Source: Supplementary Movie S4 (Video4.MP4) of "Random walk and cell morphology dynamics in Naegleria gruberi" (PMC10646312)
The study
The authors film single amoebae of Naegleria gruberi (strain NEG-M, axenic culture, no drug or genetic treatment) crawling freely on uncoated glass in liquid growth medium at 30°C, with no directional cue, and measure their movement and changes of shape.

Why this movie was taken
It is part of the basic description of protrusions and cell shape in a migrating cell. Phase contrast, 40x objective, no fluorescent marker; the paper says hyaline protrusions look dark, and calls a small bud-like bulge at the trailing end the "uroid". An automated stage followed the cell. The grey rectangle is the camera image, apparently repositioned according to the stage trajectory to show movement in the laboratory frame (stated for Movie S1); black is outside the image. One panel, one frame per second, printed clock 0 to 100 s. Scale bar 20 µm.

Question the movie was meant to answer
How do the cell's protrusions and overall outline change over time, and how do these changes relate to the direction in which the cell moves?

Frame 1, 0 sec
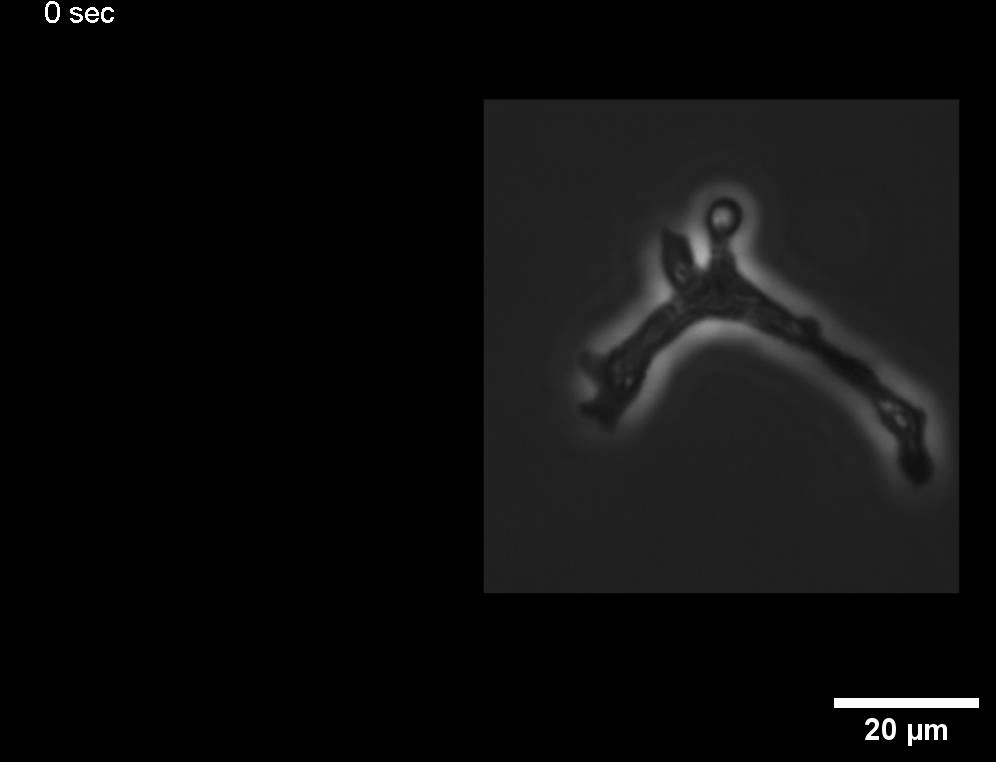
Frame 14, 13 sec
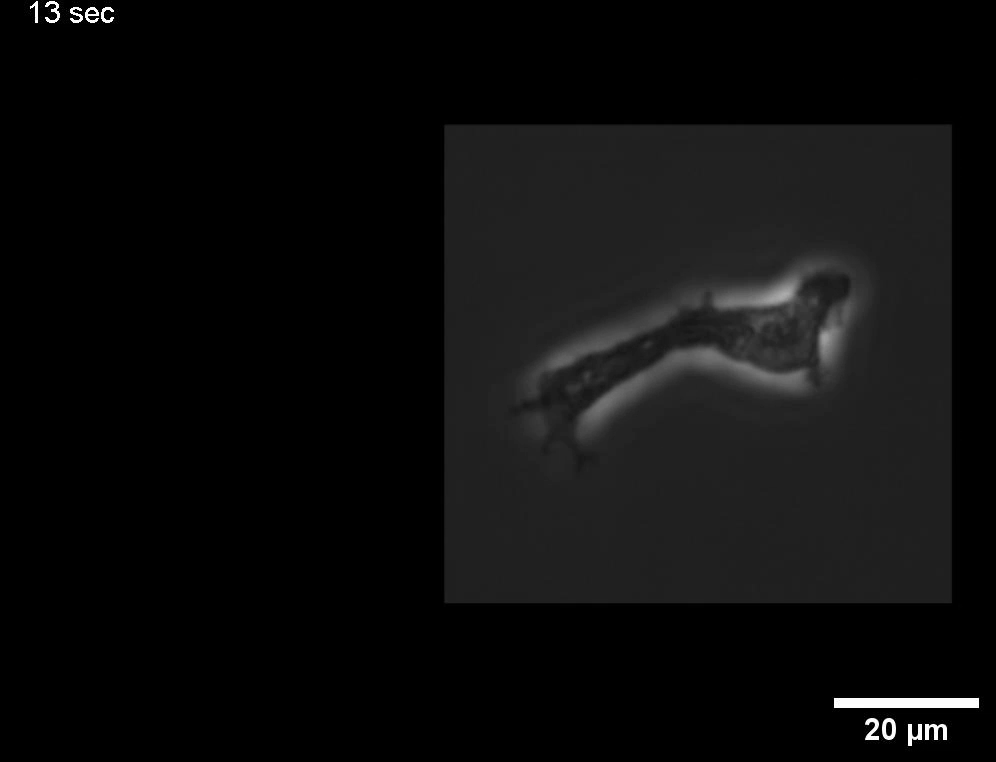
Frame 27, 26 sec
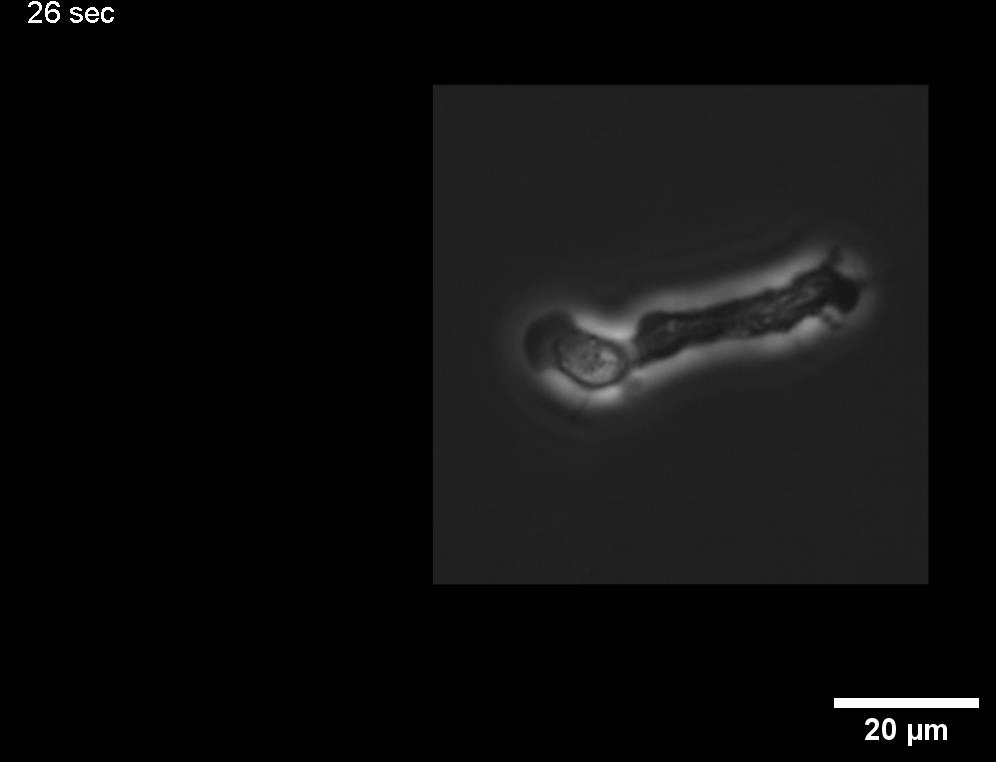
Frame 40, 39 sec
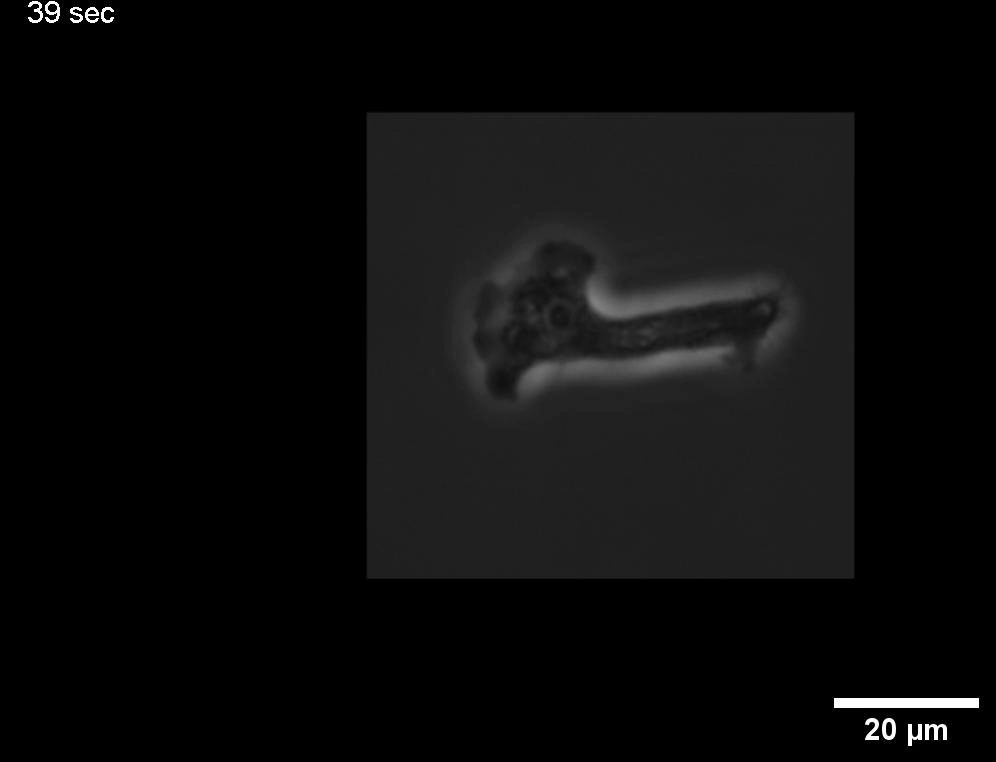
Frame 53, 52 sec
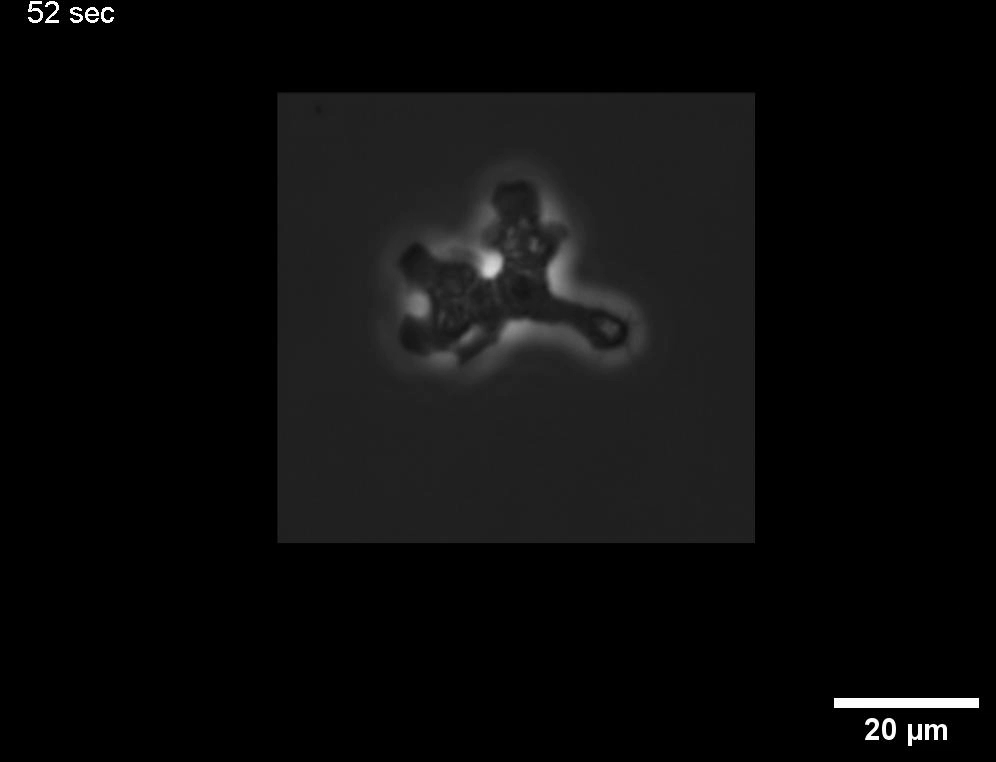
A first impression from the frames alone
A raised, necked, rear-looking bulb becomes the front within seconds. Seen: from about 20 s this end rounds into a smooth-rimmed bulb whose granular interior turns phase-bright. A broad hyaline lobe then spreads from one side between 23 and 28 s, while the bulb's dark rim stays unbroken behind it. By 31 s the bulb is dark and flat and the neck is wide open. Inference: the end thickened or lifted, then spread again, and pressure may have built up in it and been released as a bleb-like front. Shape alone would have labelled this end a uroid or tail, so a bulbous, raised end does not reliably mark the rear in this cell. An actin-filled sheet in front of a thick bulb would look similar.

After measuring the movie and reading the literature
Bright swollen cell end becomes the front
In one crawling Naegleria amoeba, an end that had briefly pulled back swelled into a bright ball, pushed out a clear lobe and within about ten seconds led the cell again, while a similar ball in another recording emptied and shrank.

No height, actin, membrane or adhesion signal exists here, so thickening, lifting, pressure and blebbing are untested. What follows is seen in phase contrast.

At 14-19 s the left end of this rod-shaped amoeba loses its flat dark tip and rounds around granular cytoplasm and the nucleus. It brightens from 46 grey levels at 18 s to 107 at 23 s and falls to 33 by 33 s. The rod and background do not follow, so focus or display scaling cannot explain it. A clear lobe grows from a small dark tab at about 24 s into a crescent, with a dark line behind it until about 29-30 s; its edge is patchy by 31-34 s. The neck narrows only from 7.7 to 6.1 µm and recovers.

The end did change role. It retreated about 3 µm between 17 and 23 s while the opposite end extended, then advanced at about 1.7 µm/s. But it had also been extending before 10 s, so it is a paused front, not an established tail. It is larger than the paper's uroid bud and nucleated, which weakens the reader's claim that shape would call it a uroid.

I counted 3 strong bright-bulb events in 2 of 6 movies: this one and two in Video2. One became the front. One (42 to 141 to 30 grey levels) sent out a lobe from its rim, then emptied, and the lobe shrank. The third was not scored for fate, and its dark crescent came before peak brightness. A weaker swelling occurs at this cell's other end at 4-12 s. So a bright bulb can precede advance or withdrawal, in these events only; bulb-first order and venting through a sealed rim are not general. Sampled frames of the other four movies show no comparable bright bulb, which is weak evidence of absence.

Figure 2B starts at 29 s, after the bright phase. The paper suggests local pressure release yet says protrusions did not look like blebs. Later work shows that N. gruberi on glass makes actin-free blebs, some extending into lamellae, with actin arcs behind. A bleb-like start would be another example of that, and an actin sheet is equally likely. The remaining new element is the bright rounded stage, in 3 events. Figures 3, 4, 6, 7 and 8 and the supplementary images were not opened.

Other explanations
1. Actin-driven sheet in front of a thick body. For: slow, broadening, later wrinkled lobe, and a dark tab already there. Against: smooth rounded cap and the dark line. About 45%; not excluded, needs F-actin.
2. Passive refilling: granular cytoplasm streams into the end and its bulk alters contrast, without special pressure. For: streaming in the paper; a larger, weaker swelling at the other end (disc 47 to 57 to 34). Overlaps with the best explanation and with rival 1. About 30%; needs height and flow data.
3. The end lifts off the glass or out of focus. For: loss of the dark thin look, trailing fibres. Against: the rod stays sharp, but that does not test local lifting. About 25%; may coexist; needs interference reflection.
4. Phase halo or shade-off alone. Against: tip reversal and lobe are seen independently of brightness. Under 10% for the whole event, though the brightness is partly phase optics.
5. Splice, display or stage artefact. Against: continuous cell shape, steady rod and background. Under 3%.
These are not mutually exclusive, so the figures do not sum to 100%.

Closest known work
Nearest: PMC12687775 (preprint, opened) and its published form PMC13598255 (opened by keyword passages). N. gruberi on glass makes actin-filled lamellae and actin-free blebs (unconfined cells: 49% blebs, 37% lamellae, 12% both); some blebs extend into lamellae; actin arcs lie a few µm behind bleb edges. Same: species, glass, bleb-to-lamella order, arc behind the edge. Different: DIC and fixed-cell actin; no phase-bright rounded end accompanying the lobe in the passages read. What is left as new is only that optical stage, in 3 events.

PMC10646312 (source, opened): dumbbell ends switching roles and suggested local pressure release; no bulb.

PMC7725310, PMC4328143 and PMC6688797: titles and abstract openings only, not opened; general context.

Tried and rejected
Global focus or exposure change: rejected, rod and background steady. Splices or repeated frames: none apparent; whole-frame jumps follow camera-rectangle shifts. Dark-threshold whole-cell mask: failed. Automatic lobe front and area: inconsistent, not used. The bulb as a classic uroid: rejected, it holds the nucleus and had been extending earlier. Nucleus needed for brightening: not supported, as the first Video2 bulb brightens while a nucleus-like ring lies in the main body. Bulb always before lobe: not supported.

